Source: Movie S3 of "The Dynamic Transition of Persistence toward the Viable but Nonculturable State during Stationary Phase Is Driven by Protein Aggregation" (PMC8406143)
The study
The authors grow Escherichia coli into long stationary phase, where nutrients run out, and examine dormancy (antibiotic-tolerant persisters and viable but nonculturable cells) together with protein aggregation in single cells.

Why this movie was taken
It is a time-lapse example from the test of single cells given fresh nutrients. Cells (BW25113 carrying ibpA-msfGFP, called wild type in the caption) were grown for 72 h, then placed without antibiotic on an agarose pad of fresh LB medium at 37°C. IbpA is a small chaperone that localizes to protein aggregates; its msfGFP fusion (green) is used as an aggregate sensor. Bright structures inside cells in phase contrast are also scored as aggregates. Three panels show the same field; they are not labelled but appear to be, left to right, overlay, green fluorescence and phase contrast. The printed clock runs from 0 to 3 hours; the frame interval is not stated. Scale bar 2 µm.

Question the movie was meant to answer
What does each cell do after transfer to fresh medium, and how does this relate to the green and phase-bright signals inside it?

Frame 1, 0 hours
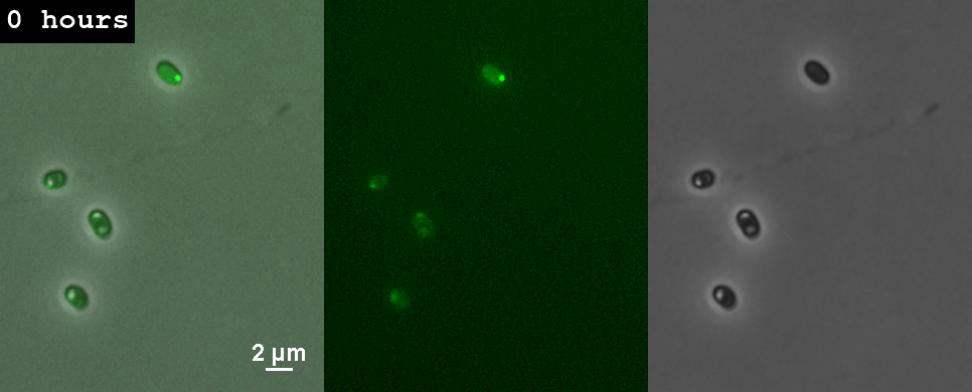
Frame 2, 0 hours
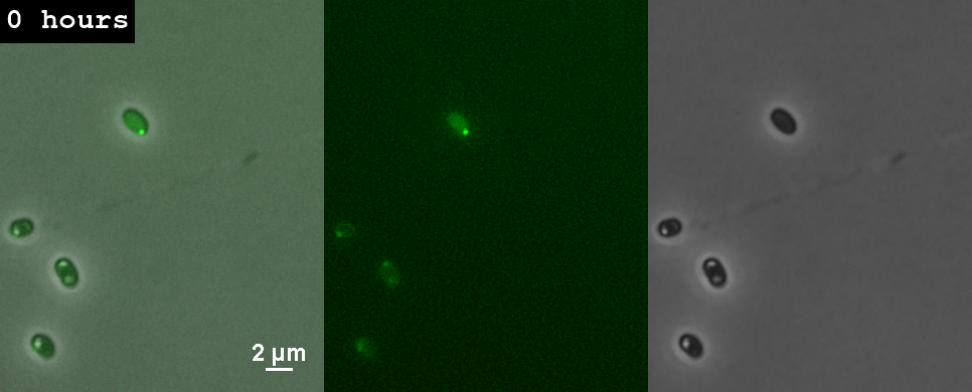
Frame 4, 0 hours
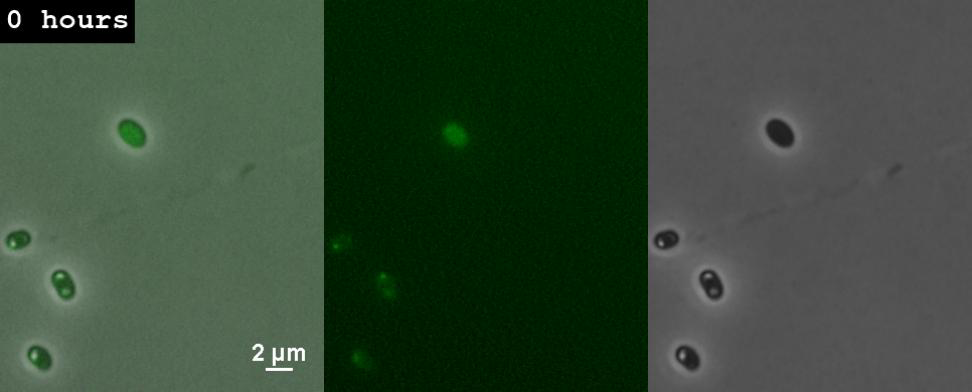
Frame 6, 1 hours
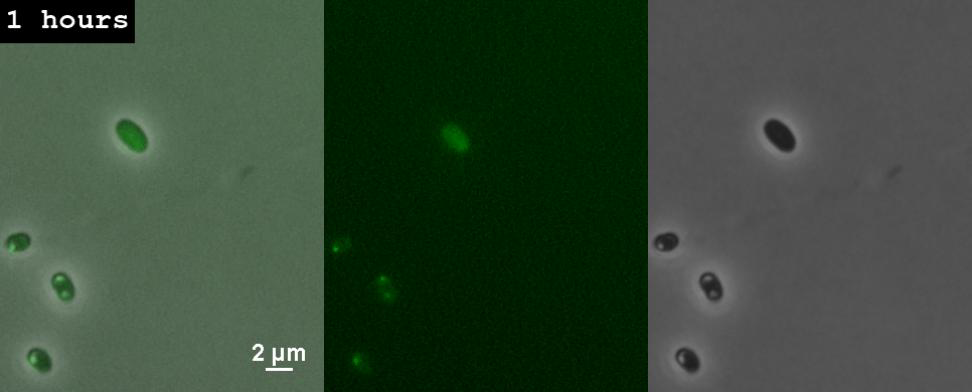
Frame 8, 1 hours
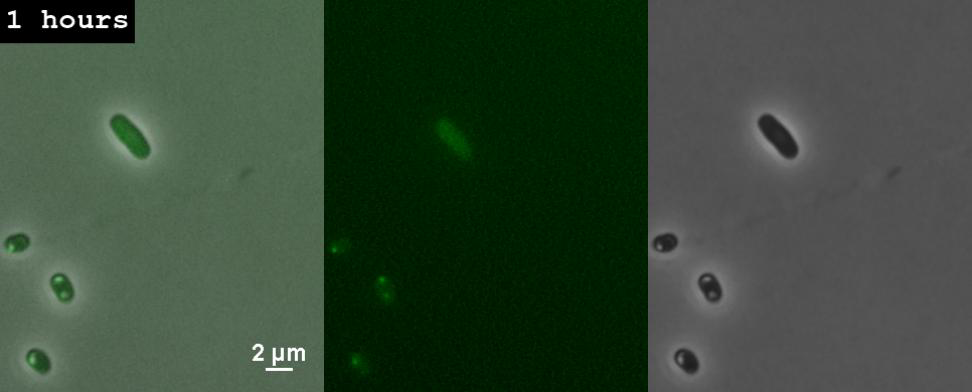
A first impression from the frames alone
IbpA focus disperses as the cell plumps, before sustained elongation. Frames: the compact polar IbpA-msfGFP focus weakens in frame 2, is broad in frame 3 and gone by frame 4. The cell widens over frames 3-4, and steady lengthening only starts around frames 5-6. Established: ATP-driven DnaK/ClpB can extract aggregated proteins, and starved bacterial cytoplasm can become dense and less mobile. Inference: two routes are possible. Chaperones may dissolve the deposit once ATP returns, or water uptake and relief of crowding may loosen a weak condensate, with disaggregases finishing the work. The coincidence of swelling and dispersal makes the second route worth testing; the background treats the focus only as an aggregate marker.

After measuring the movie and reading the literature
Protein clump disperses as a starved bacterium wakes
In the one starved bacterium of four that wakes up here, a glowing protein clump spreads through the cell while the cell is already fattening, but whether the fattening helps to dissolve the clump is untested.

Cause is untested: no movie separates swelling from feeding, and none reports ATP, DnaK or ClpB.

Of four 72-h-starved cells in Movie S3, one regrows. It starts with a compact, phase-dark polar IbpA focus; the three that never grow carry phase-bright inclusions with dimmer green signal. The first reader saw the focus disperse while the cell plumped.

The event is real in that one cell. Focus contrast holds from frame 1 to 2 (95, 92), then falls to 22 and 14 and stays absent to frame 15, while all three neighbours keep theirs. The reported weakening in frame 2 is not seen, although slight saturation in frame 1 could hide some. In frame 3 the light is a broad inward hump; in frame 4 it is even. Total light is nearly constant and body light rises, so the label spreads; but frame-to-frame changes of 4-13% in the neighbours prevent an exact balance. The focal plane moved in frame 3, but frame 4 returned to the earlier plane with no focus.

The cell does widen before most of its lengthening: volume is up about 12, 30 and 53% in frames 2, 3 and 4, with non-growers within 10%.

Does swelling release the deposit? S2 is the only comparison, in ofloxacin-treated cells. All four cells with clear foci lose them while enlarging. Three lose most contrast in the first step, as they swell 22-27%, which suits the swelling idea. The fourth, with the brightest focus, swells equally (22%) and keeps it, still holding 71% at 1.44x volume. Two of the three fast losers are already at the noise level of focus-free cells. So one cell in four speaks against a single swelling threshold; deposit size or stiffness could explain it. Losing the focus did not ensure recovery: only one of the four founded a colony, one lysed, and two stayed undivided and regained foci.

I favour ordinary chaperone-driven disaggregation running beside normal early widening, at about 70%, with the chaperone part inferred. The paper states that aggregates are degraded as growth resumes, citing these movies, but its figures for this experiment plot only starting intensities. The nearest paper follows focus dissolution with growth rate in single cells and sees dnaK reporter rise first; another reports width rising about 30 minutes before length. What is left is their joint timing in five cells, an ordinary result.

A decisive test would swell starved cells without nutrients, or feed them with swelling blocked, at one-minute z-stacks with a second label on the aggregated protein.

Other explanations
1. Swelling/relief of crowding loosens a weak condensate (about 15% as main cause). For: S3 collapse (frames 2-3) overlaps widening (2-4); 3 of 4 S2 cells lose contrast in the first swelling step. Against: S3 frame 2 has 12% more volume and an intact focus; 1 of 4 S2 cells keeps its focus through 44%. Not excluded: deposit-specific thresholds. Outline volume is not water content or density.
2. IbpA lets go while an unlabelled aggregate persists (about 10%). For: one sensor only, and this deposit was never phase-bright. Against: no focus returns through frame 15 in S3.
3. Focal-plane loss (about 3%). For: the plane shifts in frame 3. Against: frame 4 is back in plane with no focus.
4. Bleaching (about 2%). Against: total light is nearly constant and neighbours keep foci.

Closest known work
PMC8858994 (opened), nearest: same organism and fresh LB agarose; Fig 3B caption describes growth rate and phase-focus intensity per cell, foci falling as growth restarts, dnaK reporter rising first. Differs: phase-bright foci, growth rate rather than width.
PMC13018629 (opened): in rich medium width rises about 30 min before length, as previously observed. Differs: no aggregates.
PMC13386906 (opened; review): liquid-to-gel aggresomes, DnaK-ClpB disaggregation. Differs: passages read give no cell-volume route.
PMC10848772 (opened): aggresomes and longer lag in pspA mutant; passages read do not address swelling.
PMC3554633 and PMC7298701 (openings only): osmolytes and aggregation; stationary-phase cytoplasm.
Left as new: only the side-by-side timing of IbpA dispersal and widening in 1 + 4 cells.

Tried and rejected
Tight phase threshold: masks of cells with bright inclusions jumped; replaced by softer filled masks. Focal-plane loss: rejected with frame 4. A common swelling threshold for focus loss in S2: not met by 1 of 4 cells, too few to exclude swelling. Treating the spread among the other three S2 cells as evidence: dropped after the noise-floor check. Focus loss as a sign of successful regrowth: dropped, since 1 of 4 S2 cells forms a colony.

